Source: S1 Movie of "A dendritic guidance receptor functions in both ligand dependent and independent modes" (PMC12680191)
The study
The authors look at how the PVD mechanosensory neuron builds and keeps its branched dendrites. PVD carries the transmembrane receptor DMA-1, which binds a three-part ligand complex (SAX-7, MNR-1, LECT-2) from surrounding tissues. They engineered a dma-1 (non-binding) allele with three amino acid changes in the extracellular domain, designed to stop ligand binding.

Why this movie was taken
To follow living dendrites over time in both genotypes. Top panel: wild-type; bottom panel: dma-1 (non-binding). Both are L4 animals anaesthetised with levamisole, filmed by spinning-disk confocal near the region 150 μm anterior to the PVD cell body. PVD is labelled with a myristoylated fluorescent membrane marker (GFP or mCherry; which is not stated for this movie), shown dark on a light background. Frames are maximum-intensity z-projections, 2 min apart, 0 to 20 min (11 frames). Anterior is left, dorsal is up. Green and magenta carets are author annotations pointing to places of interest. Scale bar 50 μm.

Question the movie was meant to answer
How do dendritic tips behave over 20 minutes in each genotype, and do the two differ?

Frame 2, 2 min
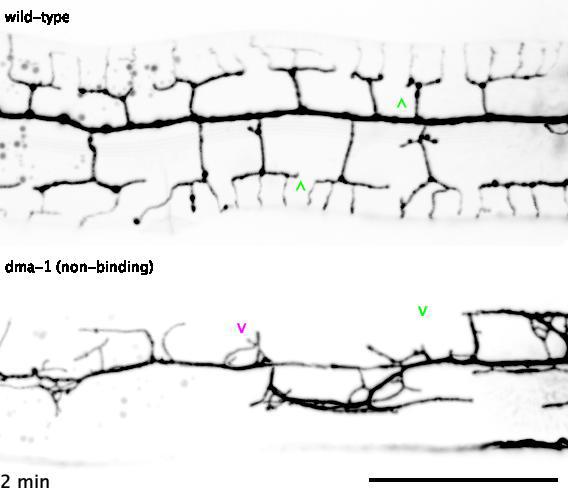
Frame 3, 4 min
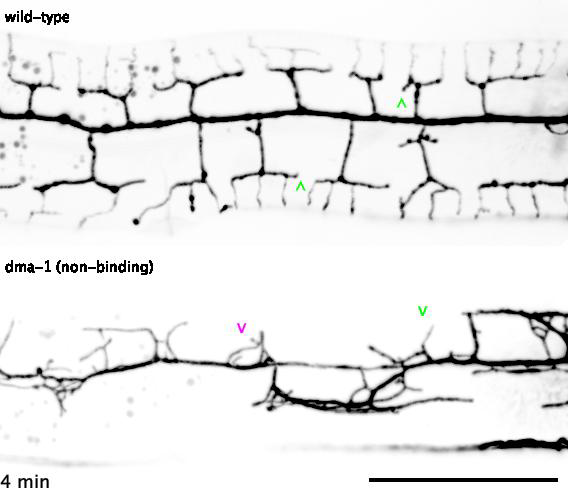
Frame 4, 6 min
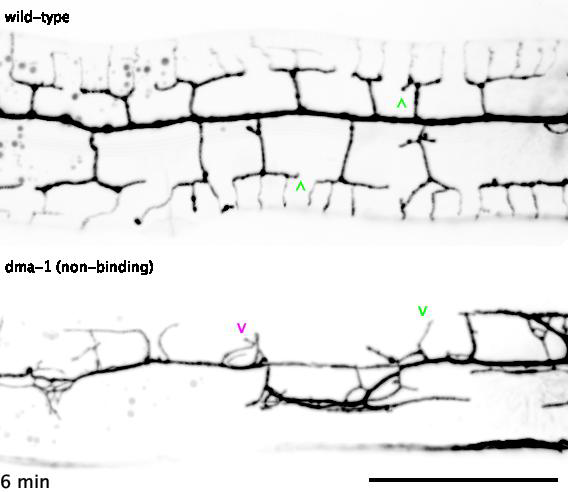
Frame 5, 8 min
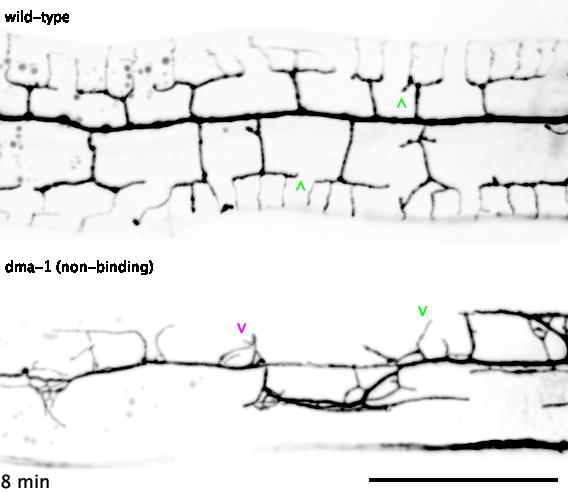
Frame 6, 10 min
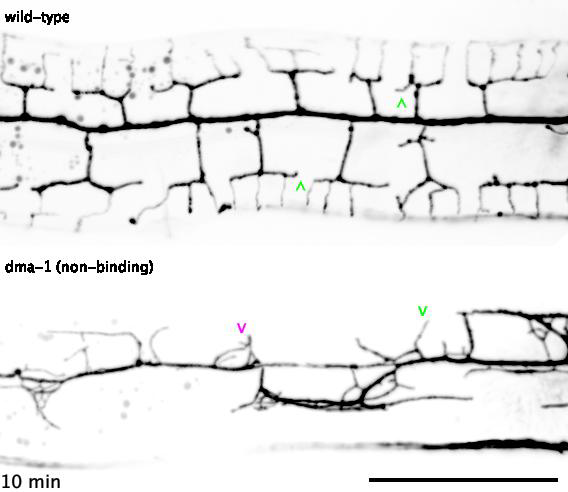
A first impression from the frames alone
A branch without predicted ligand binding bursts out, stays stalled for about ten minutes, then restarts sideways from the same tip. The stub extends about 6 µm between 2 and 4 min and then barely changes length until 14 min. It forks at 16 min and carries a posterior arm of about 4 µm at 18-20 min. If ligand contact were the only way to hold a tip, a branch in open territory should retract, yet this one persists and stays competent to grow. A metastable paused state that needs no DMA-1 ligand binding is an inference: a stable actin or microtubule core, residual binding or another adhesion could each provide it.

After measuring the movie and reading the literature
A mutant nerve twig grows, pauses, then turns
In one worm whose nerve-branch receptor was engineered not to bind its ligands, one thin twig shot out about 6 micrometres in two minutes, held its length for about eight minutes and then sprouted a side arm from its tip, much like the 'rapid growth and pause' mode already described for normal branches of this neuron.

Not tested first: no receptor-null or ligand-null animal, actin marker or second movie is available, so nothing here shows what holds the pause.

A PVD branch must find tissue tracts carrying its ligand. The source paper argues that unbound DMA-1 drives exploratory outgrowth and bound DMA-1 stabilises the result. Does the branch at the green caret reveal an unexpected holding state?

The event is real. After drift correction, a 1 µm stub becomes a 6-7 µm twig between 2 and 4 min and reaches about 8 µm at 6 min. It stays within roughly 0.5 µm of that until 14 min, then carries a posterior arm of about 1.3, 4.3 and 4.6 µm at 16, 18 and 20 min. The pause is about eight minutes. Late arrival into focus is unlikely, since neighbouring processes are sharp beforehand, though a ventral band slowly enters view in both panels, so some focus or tilt drift exists.

Of six hand-picked mutant tips in this one animal, two burst, held and restarted, three held length for 20 min, and one shortened. The wild-type panel is not free of the behaviour: the dorsal green-caret tip stays short at 4-8 min, extends sideways at 10 min, then holds with a knot at its end (by eye). So hold and restart is not specific to the mutant.

The expectation of prompt retraction is too strong. Companion work reports that all dendrites without ligand contact retract at some point within an hour, longer than this film. 'Open territory' is also uncertain: the tip stops about 2 µm from the level of a longitudinal dorsal process, and no ligand is imaged.

The pattern resembles the published wild-type 'rapid growth and pause' mode, with filopodia leaving actin-rich swellings in various directions. One prediction failed: those swellings precede growth by 1-2 min, whereas the caret tip's brightness ratio was 0.90 at 14 min and rose to 2.4 only with the arm at 16 min. Two-minute sampling could miss it, or the knot may just be a vertex. The actin explanation is therefore inferred.

Growth and retraction without ligand binding is reported in the source paper and in ligand mutants. What remains new is small: an example, in two tips of one animal, of the known cycle with a receptor predicted not to bind ligand, a mild qualification to the earlier model's statement that filopodia retract without ligand. The authors marked the site as growth and plotted totals; I found no pause analysis. S2 Fig could not be opened.

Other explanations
(1) Special metastable state actively held by unbound DMA-1 (about 5%): FOR, tips persist in the mutant. AGAINST, a wild-type tip does much the same, and no null is filmed. 
(2) Residual ligand contact or another adhesion (about 15%, may combine with the main explanation): FOR, the tip stops about 2 µm from the level of a thick longitudinal dorsal process (registered y about 320-325 versus 313), so 'open territory' is not established. AGAINST, no detectable SPR binding (Fig 1F), mutant dendrites misalign with SAX-7 tracts (Fig 3), and the neighbour turned about 3 µm further ventrally. 
(3) Out of focus before 4 min (about 5%): FOR, focus or tilt drift and clipped background. AGAINST, abrupt appearance beside sharp neighbours. 
(4) Mechanical turning or self-avoidance (about 10%): both mutant arms point posteriorly and restart near the same time (16-18 min); untested, n = 2. 
(5) Anaesthetic or phototoxic pause (about 5%): AGAINST, growth resumes late in the film.

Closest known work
NEAREST: PMC8290545 (opened): wild-type L3 PVD 'rapid growth and pause', swellings, filopodia in various directions. Same: burst, pause, new direction. Different: intact ligand binding, L3; its model says filopodia retract when ligand is absent and attributes pauses to WRC recruited by DMA-1/HPO-30. LEFT AS NEW: one example (2 tips, 1 animal) of the same cycle with a receptor predicted not to bind ligand. 
PMC13246438 (opened): ligand nulls and dma-1(ΔLRR) keep growing and retracting in L4, with similar results stated for the three-point-mutant allele; 100% of dendrites not contacting ligand show retraction within an hour, which a 20-min film does not contradict. No pause or restart statistics in passages read. 
PMC12217211 (opened): Drosophila class IV tips grow, pause and shrink, leaving pause in either direction at similar rates (0.116 and 0.117 per min in the slowest set; about 15% chance of an 8-min pause by my arithmetic, but under 1% with the fastest set, 0.335 and 0.314). Another animal and cell. 
PMC6605669, PMC6370339: search abstracts only, not opened.

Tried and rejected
Automated lengths at 16-20 min that leaked into the caret: discarded for column profiles. Neighbour value 8.1 µm at 6 min: trace seeded on an adjacent branch, discarded. 'Swelling precedes restart': tested and not supported for the caret tip (0.90 at 14 min); the neighbour's ratio rose only from 1.09-1.17 at 12-14 min to 1.34 at 16 and 2.49 at 20, in a fixed window that partly missed its tip early on, so weak. 'Restart is special to the mutant': a wild-type tip also does it. 'Ligand-free tips must retract within minutes': 3 of 6 hand-picked mutant tips held for 20 min; but 1 of 6 shortened and one transient filopodium vanished, so retraction also occurs. Tips were picked by eye, so no frequency can be claimed. Wild-type pauses were viewed, not measured.

